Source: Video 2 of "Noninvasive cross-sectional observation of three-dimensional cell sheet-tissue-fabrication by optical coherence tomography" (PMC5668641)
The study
The authors use optical coherence tomography (OCT), a label-free optical method that images living tissue in cross-section, to watch cultured cell sheets being layered into thicker tissues without scaffolds.

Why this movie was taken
It follows two sheets of C2C12 mouse skeletal myoblasts. The first sheet was already attached to a polystyrene culture dish; a second was placed on it and medium was removed so it could spread. New medium was added later to prevent drying (time not stated). Imaging was at 37 °C. Upper panel ("Gap image"): top view merged with red, which marks places where the OCT signal indicates a space between the sheets. Lower panel ("OCT image"): greyscale cross-section along the green line in the upper panel. The printed number is minutes after layering, from 0 to 22; playback is 60 times real time. Resolution is about 9 µm vertically and 20 µm horizontally; there is no scale bar.

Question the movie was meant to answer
How do the spaces between two layered cell sheets behave over time after layering, and where?

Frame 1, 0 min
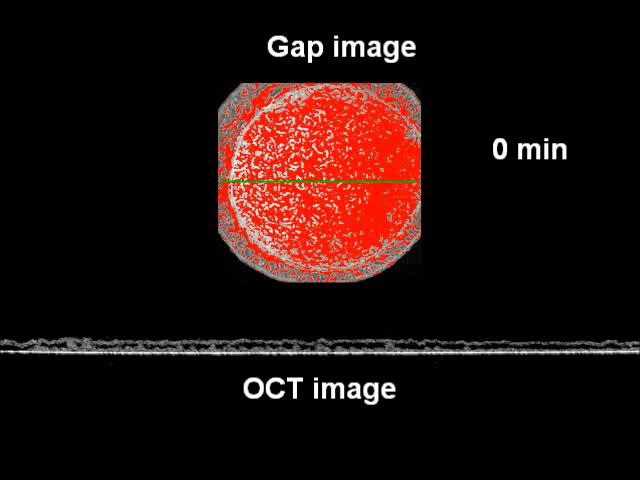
Two living layers of C2C12 myoblasts are being joined into a thicker tissue without a scaffold. Within such sheets, myoblasts normally hold together through cadherin junctions and the fibronectin-rich matrix they deposit, and the lower sheet grips the dish through integrins. Sheets harvested without proteases generally keep matrix on their basal face, which can act as glue, but only where medium has drained enough for the two surfaces to touch. The movie probes how that intervening space closes or persists, and where.

At layering, the sheets lie together but are mostly not in contact. The gap marker covers most of the disc-shaped overlap, and in cross-section a dark, weakly scattering space, probably trapped medium, separates the upper sheet from the lower one on the bright dish surface. Apposition is uneven: many small contact islands dot one half, where cellular material bridges the space, while the opposite half has a nearly continuous gap. Much of the rim is gap-free, especially beside the island-rich half, so the sheet's edge may already be seated there. Signal outside the rim may not represent inter-sheet space. With about 9 µm vertical resolution, "no gap" means close apposition, not proven molecular adhesion.

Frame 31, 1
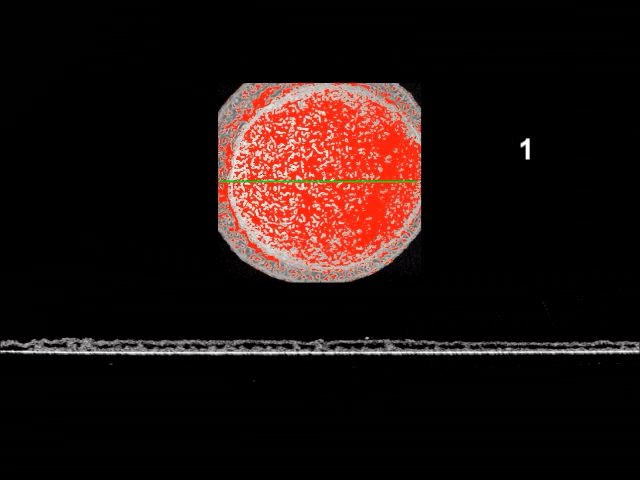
The upper sheet is settling onto the lower one from its margin inward, while most of the interior remains separated. The gap-free rim has become broader and more continuous, and contact islands have multiplied in the formerly gap-rich half, especially near its periphery; those in the other half also occupy somewhat more area. Because the pattern changes only once a minute, the pace within this minute is unknown. A large unbroken gap persists deeper in the late-attaching half and runs to the edge of the imaged field, where the sheet's own margin is cut off.

This order suggests that trapped medium is escaping at the nearby free edge, letting capillary forces and the sheet's weight press the surfaces together. A minute is too short for much migration or new matrix deposition, so the closure is probably mainly physical, though preformed matrix and integrins could begin to bind on touching. In cross-section, the upper sheet's wavy surface flattens while the main cellular bridges hold their positions with dark pockets between them, so the sheet is sagging taut more than sliding, and early contacts may be anchoring it.

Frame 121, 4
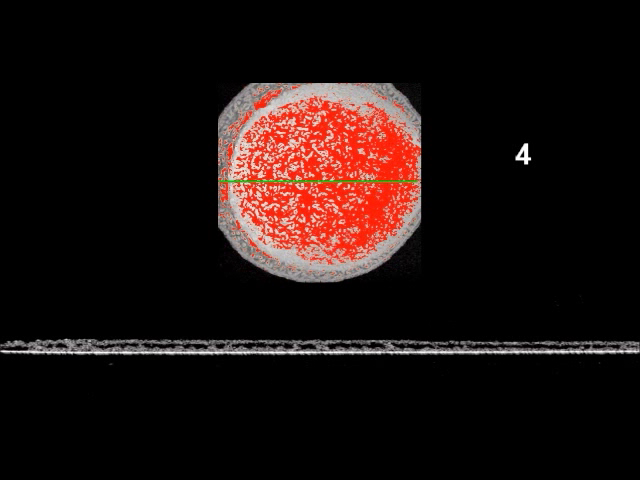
The upper sheet keeps seating from its margin inward, but unevenly. The gap-free band widens steadily along the two flanks on either side of the section line, while it advances little beside the island-rich half, where contact came first. In the formerly gap-rich half, the unbroken space is being subdivided by many small contacts, leaving a smaller continuous gap.

The older islands largely keep their shapes and positions, and in cross-section the main bridges still stand between dark pockets. Early contacts therefore seem to pin the sheet without spreading quickly. Probably medium drains easily from the open flanks, but is held among the islands, where narrow, winding channels and ridges in the cell layers resist flattening. The stack keeps almost the same height along the section line, so the interior is not yet being compressed even as the flanks seat. Slow, edge-led progress still fits drainage and capillary settling better than cell migration, though integrin–matrix binding could be stabilising the new contacts.

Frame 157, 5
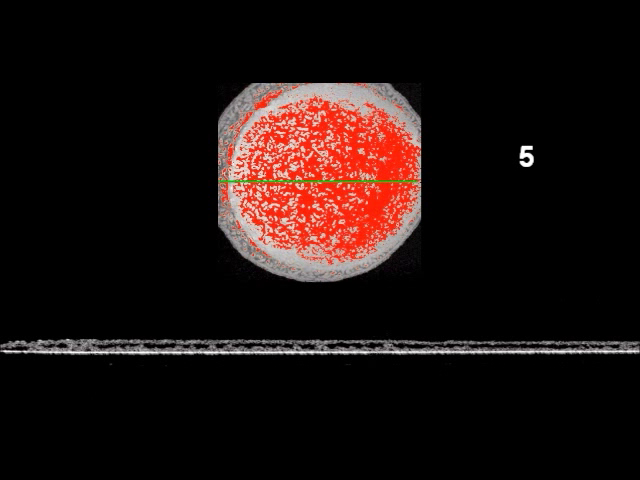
The upper sheet's seating has slowed: the margin gains only a little ground, mostly along the two flanks, while the interior stays separated. Contact islands in the first-attached half keep their places and most of their outlines, and the bridges between the sheets still stand in cross-section, which supports their role as stable anchors.

In the late-attaching half, the recent contacts hold and together gain about a tenth in area, almost all of it toward the periphery, while the deeper part remains nearly continuous gap. Individual contacts change shape a little in both directions, as expected for places where the two surfaces are separated by a film close to the detection limit. Medium squeezed from the tightening margin therefore does not lift the sheet off again on any scale visible here. Touching alone need not mean strong integrin–matrix attachment, but nothing in this minute suggests that contact is being lost.

The sparser signal outside the rim should not be counted as closure between the sheets.

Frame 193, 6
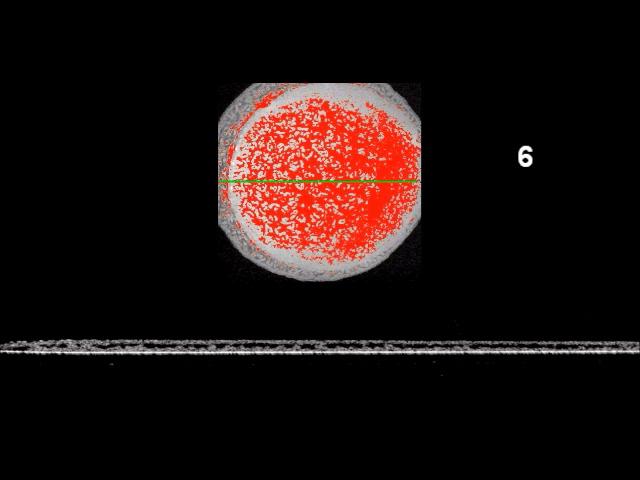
The upper sheet is now nearly stationary, with its seated margin gaining only a thin strip along the two flanks, where scattered gap remnants thin out. The interior stays separated. The contact islands keep their shapes and places, and cellular bridges still stand between dark pockets in cross-section.

Slowing fits drainage of a thin film: as the sheets come closer at the rim, the escape path for medium narrows and its resistance rises steeply, so the seated margin probably begins to seal in the remaining medium. The islands are not visibly spreading, so the cells show no sign yet of zippering the sheets together from these anchors. Integrin–matrix bonds may be strengthening within them, but OCT cannot show that.

The late-attaching half continues to gain a little contact near its periphery, so its margin is still seating slowly while its deeper part stays open.

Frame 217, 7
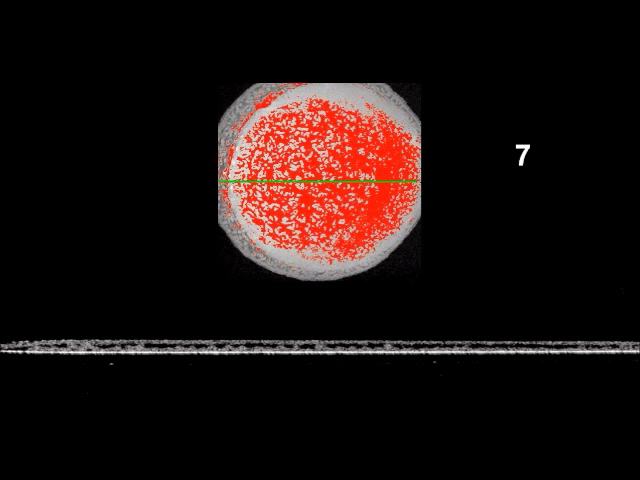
The two sheets are close to a standstill: a seated rim surrounds an interior that remains separated. The rim gains only a sliver along the flanks, where a few scattered gap remnants thin out. Contact islands keep their outlines and places, and in cross-section the same cellular bridges stand between dark pockets.

That persistence suggests the remaining space is held in a temporary mechanical balance. Medium probably leaks out very slowly past the seated rim, while the bridges and the sheets' own stiffness, set by actomyosin tension and cell–cell junctions, resist flattening between anchors. Myoblasts generally need longer than a few minutes to spread protrusions or lay down enough matrix to close such spaces, so the lack of island growth does not mean that adhesion has failed.

The upper sheet's outer surface, wavy at layering, has become nearly flat while the space beneath keeps its depth. Surface tension in a thinning film of medium could be levelling it, either by pressing down the ridges or by filling the hollows between them.

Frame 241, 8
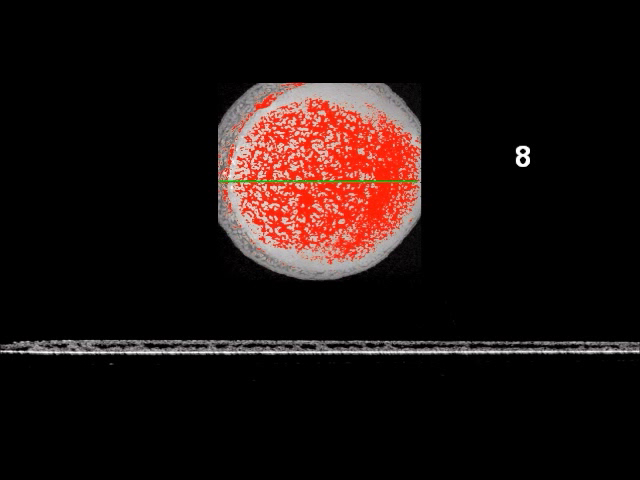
The two sheets remain near their standstill, with only a small loss of space at the edge of the separated interior. Along the flanks and near the periphery of the late-attaching half, the gap looks slightly more broken up by small contacts, while deeper in that half a continuous space persists. The older islands have not visibly spread, and the bridges in cross-section still separate dark pockets.

Any further closure is therefore confined mostly to places next to tissue that is already seated. There the upper sheet is held close to the lower one, so losing a little more medium can bring cell-surface ridges into contact; deeper in, the fluid has a longer way out. Slow drainage probably still sets the pace, although local binding of retained matrix by integrins could help hold new contacts. The change is small enough that some of it may be signal fluctuation near the detection limit.

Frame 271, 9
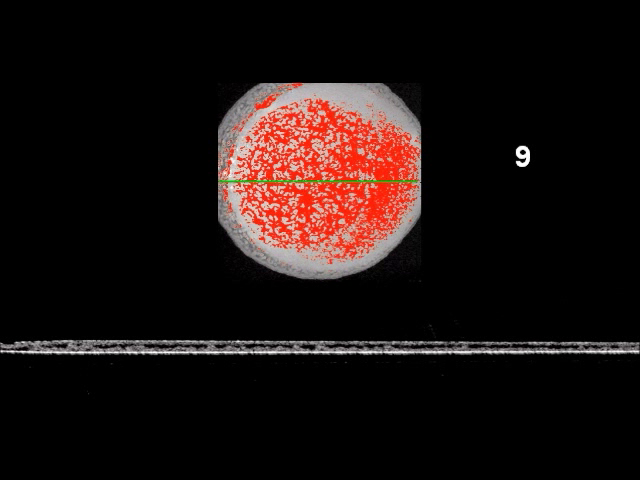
Closure has picked up in the late-attaching half, where the upper sheet is now touching down at many small, scattered points. The unbroken space there is broken into a finer network, including deeper parts that had stayed continuous, so new contact is no longer limited to places beside seated tissue. The rim gains only a little along the flanks.

The film of medium has probably thinned enough across this region for ridges on the two cell layers to meet almost together, making many separate contacts rather than one advancing front. In cross-section, the stack, whose height had hardly changed since minute 2, starts to thin, which fits liquid now being drawn from between the sheets. The older islands keep their places and widen only slightly, and bridges still flank dark pockets, so myoblast spreading from established anchors is an unlikely driver. Integrin–matrix binding could now help hold the new contacts.

The change appears almost in one step, so its true speed is unclear, and a small shift in signal level could exaggerate it.

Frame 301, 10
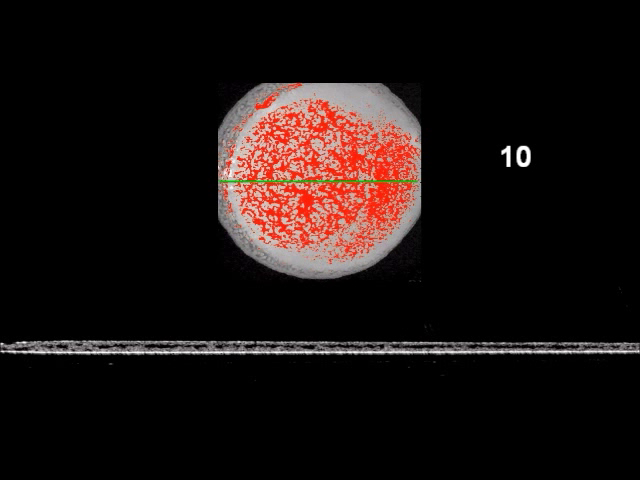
The two sheets are now coming together across the whole interior, no longer mainly in the late-attaching half. There, the remaining space breaks into finer strands and specks, especially along the flanks. In the first-attached half, the contact islands look broader and some join, leaving narrower channels between them. Established contacts are therefore now clearly growing, beyond the slight widening of the previous minute.

In cross-section, the dark space looks thinner in places but persists as pockets, so trapped medium is probably still thinning slowly. Tissue beside a contact is already close to the lower sheet and should touch next. Integrins binding retained matrix could help contacts widen, but closure in both halves together still suggests drainage more than cell spreading.

The gap pattern holds through the minute and then switches, so these steps probably reflect once-a-minute sampling, not sudden attachment; a global signal shift could add to the apparent loss.

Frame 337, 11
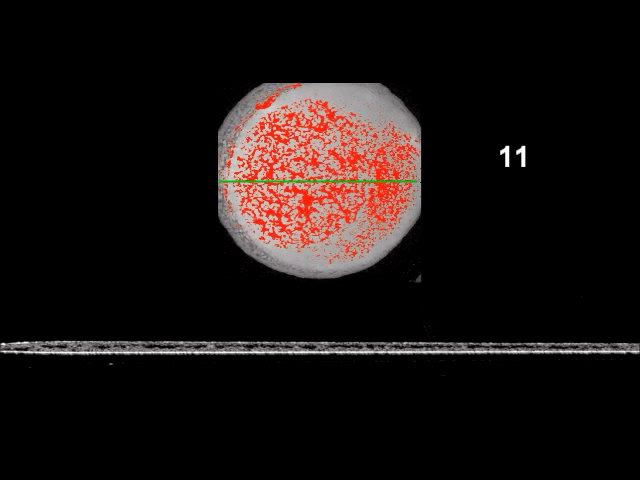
The upper sheet is still settling onto the lower one, and the late-attaching half is now closing faster than the half that touched first. Its flanks have gone from a dense network to sparse specks of gap, leaving a more continuous core near the section line. In the first-attached half, the channels between contact islands narrow and break, but many keep their layout.

In cross-section, the dark space is thinner and more interrupted, and the upper surface appears slightly lower toward the late-attaching end. This uneven loss makes a uniform signal shift, which I raised last time, a less likely sole cause.

Probably the late-attaching half held a shallow, even film that can vanish over a wide area once thin enough, whereas the early islands prop the sheet up around deeper pockets. Because medium was removed, evaporation may be adding to drainage by strengthening capillary suction. Integrin–matrix binding could then secure the new contacts, though OCT cannot show it.

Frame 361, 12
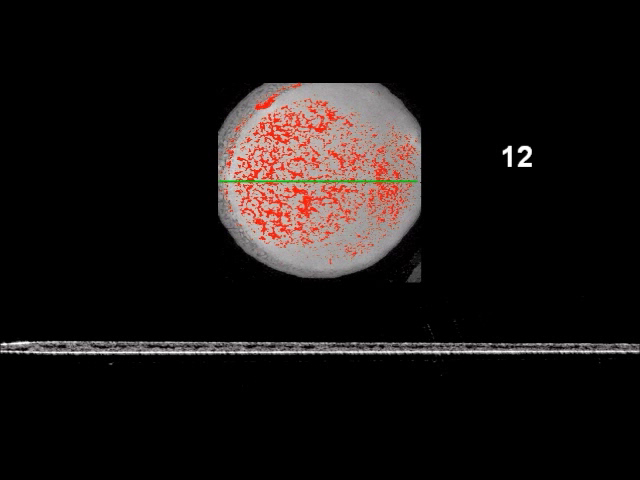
The two sheets are now in close apposition over most of their overlap, with the remaining space falling from about half to a third of it in one minute. The late-attaching half keeps mainly specks, densest in the core near the section line. Contact has also spread between that core and the first-attached half, where the channels around the older islands narrow and begin to break, although many still link into one network. In cross-section, the dark space is reduced to thin dashes.

Most of the rim has long been seated, so medium in this network has few open ways out sideways, yet the interior closes faster than before. Some fluid probably now leaves upward, between the myoblasts of the upper sheet, drawn by evaporation from its exposed surface; it may also seep through films too thin for OCT to resolve. Bare dish is starting to show beyond the late-attaching end, which suggests that the surrounding medium is receding. The largest remnants lie among the early islands, consistent with deeper pockets propped open there. Contact over this wider area gives integrins more retained matrix to bind, but firm adhesion remains unproven.

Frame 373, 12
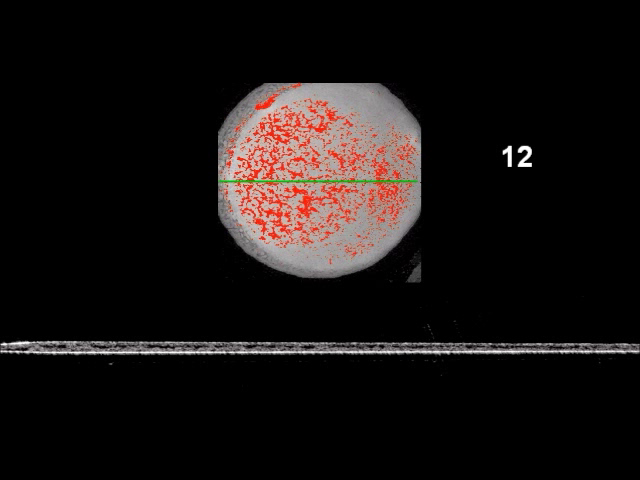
The two sheets show no visible change within this minute. The same thinning channels remain among the early contact islands, the same specks persist in the core of the late-attaching half, and the same thin dark dashes separate the sheets in cross-section.

This pause says little about the cells, because the gap pattern seems to be sampled about once a minute, so the same scan is probably still being shown. It is not evidence that medium has stopped leaving or that the contacts have locked. Whether space keeps shrinking once the last channels break into isolated pockets will test my suggestion that fluid can leave without open channels, upward through the upper myoblast layer or through films too thin to resolve.

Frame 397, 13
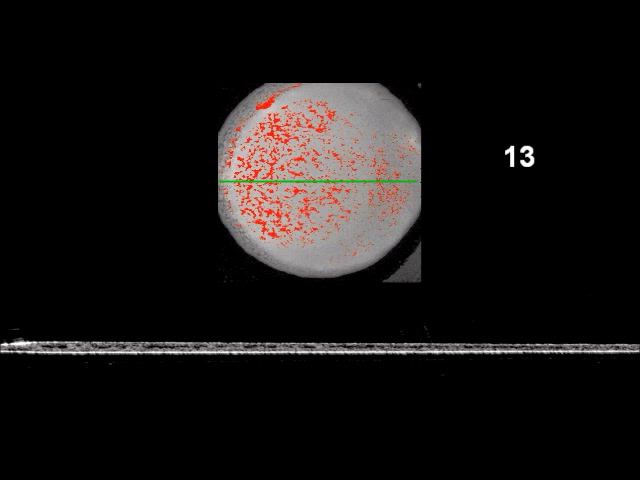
The space between the two myoblast layers halves again and changes from a connected network into isolated pockets. The core of the late-attaching half is now only sparse specks, and the zone between the halves has largely closed. Among the early contact islands, the channels have broken into separate flecks, with the largest remnants toward the outer side of that half. In cross-section, the dark dashes are also clearest there, while the layers look thinner and more tightly packed toward the late-attaching end.

Medium may have used the last channels during this minute, so the loss itself does not yet show another route. Any further shrinkage of these pockets would point to fluid leaving upward through the upper layer or through unresolved films; cells could also be taking some up. Closure that is still widespread within minutes fits thinning of trapped medium better than myoblast migration. As contact broadens, integrins can meet more retained matrix, probably shifting the sheet from being held by capillary forces toward being held by adhesion, though no frame shows that bonding.

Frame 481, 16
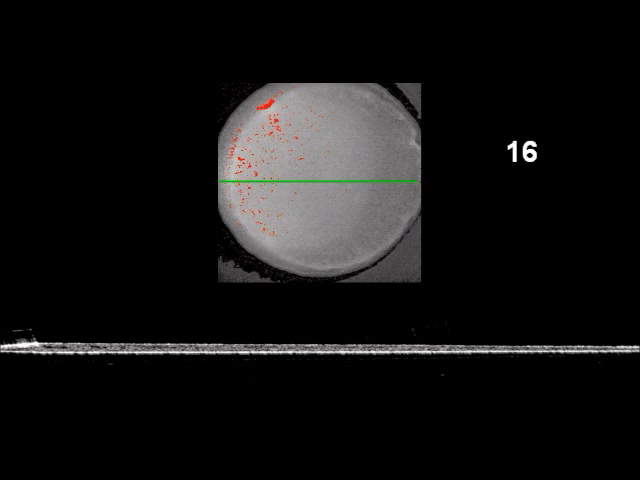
The two myoblast layers are now closely apposed across most of their overlap, with closure sweeping from the late-attaching half toward the half that touched first. The late-attaching core has essentially no detectable gap by minute 15. By 16, only scattered flecks remain near the outer side of the first-attached half, plus a larger pocket just outside its bright rim. That pocket has also shrunk, by roughly a third, and may hold medium in the step beneath or beside the sheet edge, not between the main faces. The earliest contacts therefore did not seed the earliest complete closure.

Isolated pockets vanish without visible channels, so fluid probably leaves upward through the myoblast layer or through unresolved films. In cross-section, most dark dashes have gone and the bilayer tapers toward the late-attaching end, as expected if liquid is lost there first. The bare dish beyond that rim also becomes more visible, probably as residual medium recedes, which supports evaporation and capillary suction. Cells may themselves be losing water as the remaining medium concentrates, so drying could lower gap contrast too. Whether integrin–matrix bonding holds would be tested by rewetting.

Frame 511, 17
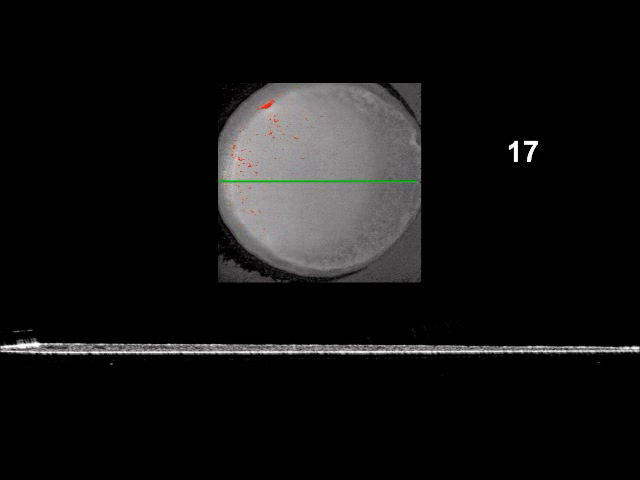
The two myoblast layers have lost nearly all their detectable separation, with only a few small remnants along the outer side of the first-attached half. Flecks nearer the centre vanish first and those near that rim shrink in place, so closure is still moving outward from the late-attaching side. The larger pocket just outside the rim loses over a third of its area, so whatever holds the sheet edge up there does not stop medium from leaving.

At the late-attaching end, the bilayer looks thinner in cross-section, and the tissue in top view becomes darker and more mottled over a broader zone. The liquid covering the sheet has probably thinned there until the uneven cell surface shows through, which would strengthen capillary suction. The myoblasts may also be losing water and shrinking as the remaining medium concentrates, so the thinning need not all come from fluid between the sheets. Close contact favours integrin–matrix bonding, but continued drying would stress the cells, making rewetting important for survival as well as a test of adhesion.

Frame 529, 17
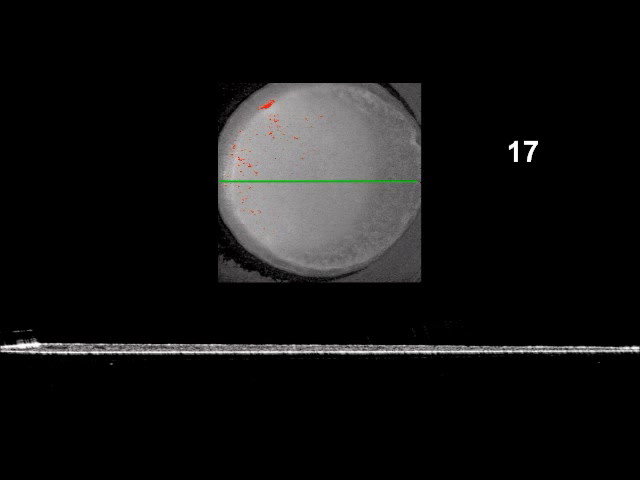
The two myoblast layers show no visible change within this minute. The same few remnants of space remain along the outer side of the first-attached half, the larger pocket just outside the rim keeps its outline, and the bilayer keeps the same taper toward the late-attaching end in cross-section.

As in the earlier pause, the same scan is probably still being shown, so this does not mean that medium has stopped leaving or that integrin–matrix bonds have locked the sheets together. The next scan can separate two possibilities for the pocket by the rim: shrinkage along with the small flecks would fit one more space losing fluid, whereas a remnant that stops shrinking would suggest a fold in the sheet edge that thinning of the medium alone cannot flatten.

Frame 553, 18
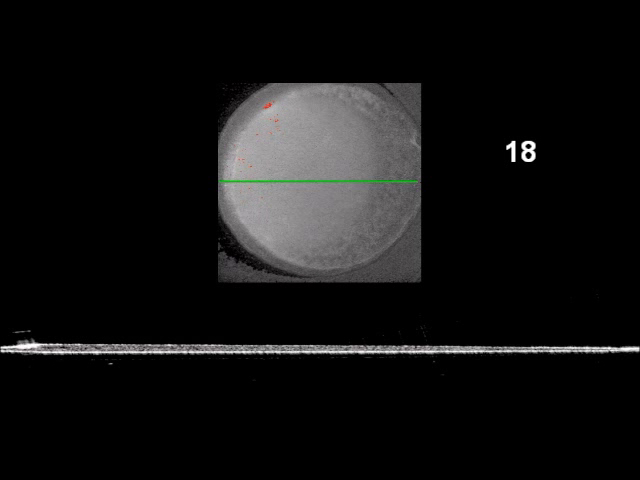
The last isolated pockets between the two myoblast layers are now nearly gone. Most flecks along the outer side of the first-attached half have vanished, those nearer the centre completely, and the survivors have shrunk in place. That fits pockets still losing fluid, though drying cells could also reduce gap contrast.

The pocket just outside the rim has lost about half its area, though it is still the largest remnant. It shrinks in step with the others, as expected of a deeper pocket that drains last beside the sheet edge and not of a fixed fold.

The mottled zone at the late-attaching end reaches farther inward, and the bilayer narrows to a thin band there in cross-section. The stack now stands at little more than half its starting height. The dark space accounts for only about half of the loss since minute 8, so the cell layers themselves have probably been compacted or dried. Liquid is probably still being lost from that side, pulling the layers together by capillary suction. Integrins can now meet retained matrix almost everywhere, but contact made by drying could still be reversible, and the exposed myoblasts are probably under rising osmotic stress.

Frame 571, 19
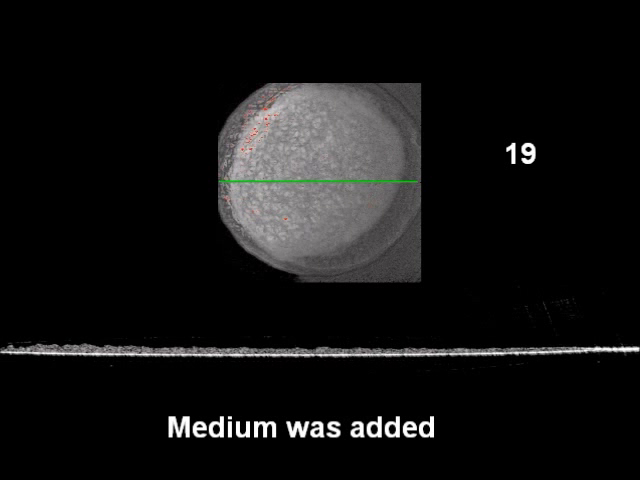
The two myoblast layers stay together as medium is added this minute, so most of their contact survives the first rewetting. Fresh medium removes the air–liquid surface whose capillary force probably pressed the sheets together, yet no broad gap reopens. Retained matrix bound by integrins may already be holding them, although medium may not yet have had time to seep in. Coverage is incomplete: bare dish still shows beyond the late-attaching end, and tissue there merges with a raised, very bright dish line, so this end is probably still uncovered.

Small gap flecks return along the outer rim of the first-attached half, but also in the ring beyond it, probably outside the sheets' overlap. They could mean slight local lifting or altered gap detection under liquid.

The upper sheet now looks cobbled, most coarsely in the first-attached half. The bumps lie largely where contact islands and bridges stood earlier, so they are probably the same thick cell clusters or wrinkles, which a liquid film had levelled or pressed flat. The stack is no thicker than before flooding and keeps its taper, so its thinning was mostly a change in the tissue, not just loss of liquid above it, and the cells have not swollen detectably.

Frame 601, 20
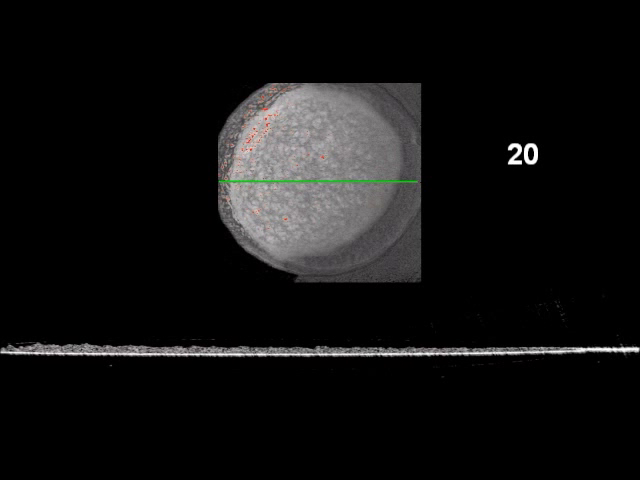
The two myoblast layers stay joined a minute further into rewetting, while small gap flecks become slightly more numerous along the outer rim of the first-attached half. A few are clearer in the interior, one of them distinct at a site where it was faint a minute ago. They stay isolated, and the cross-section shows no continuous dark layer, so medium is not peeling the sheets apart.

Fresh medium may have begun seeping into the weakest spots, mainly where closure came last and contact was shortest. About a quarter of the flecks, however, lie in the ring beyond the bright rim, probably where there is no second sheet to lift, so altered gap detection under liquid is at least as likely. Elsewhere, retained matrix bound by integrins could be resisting entry; over the flooded area, without capillary pressing, continued contact increasingly favours real adhesion, although slow seepage through a very thin space could also delay separation. The late-attaching end still appears uncovered, so its contact is not yet tested.

The upper sheet keeps its cobbled surface, so the cells have not smoothed or flattened it since medium returned.

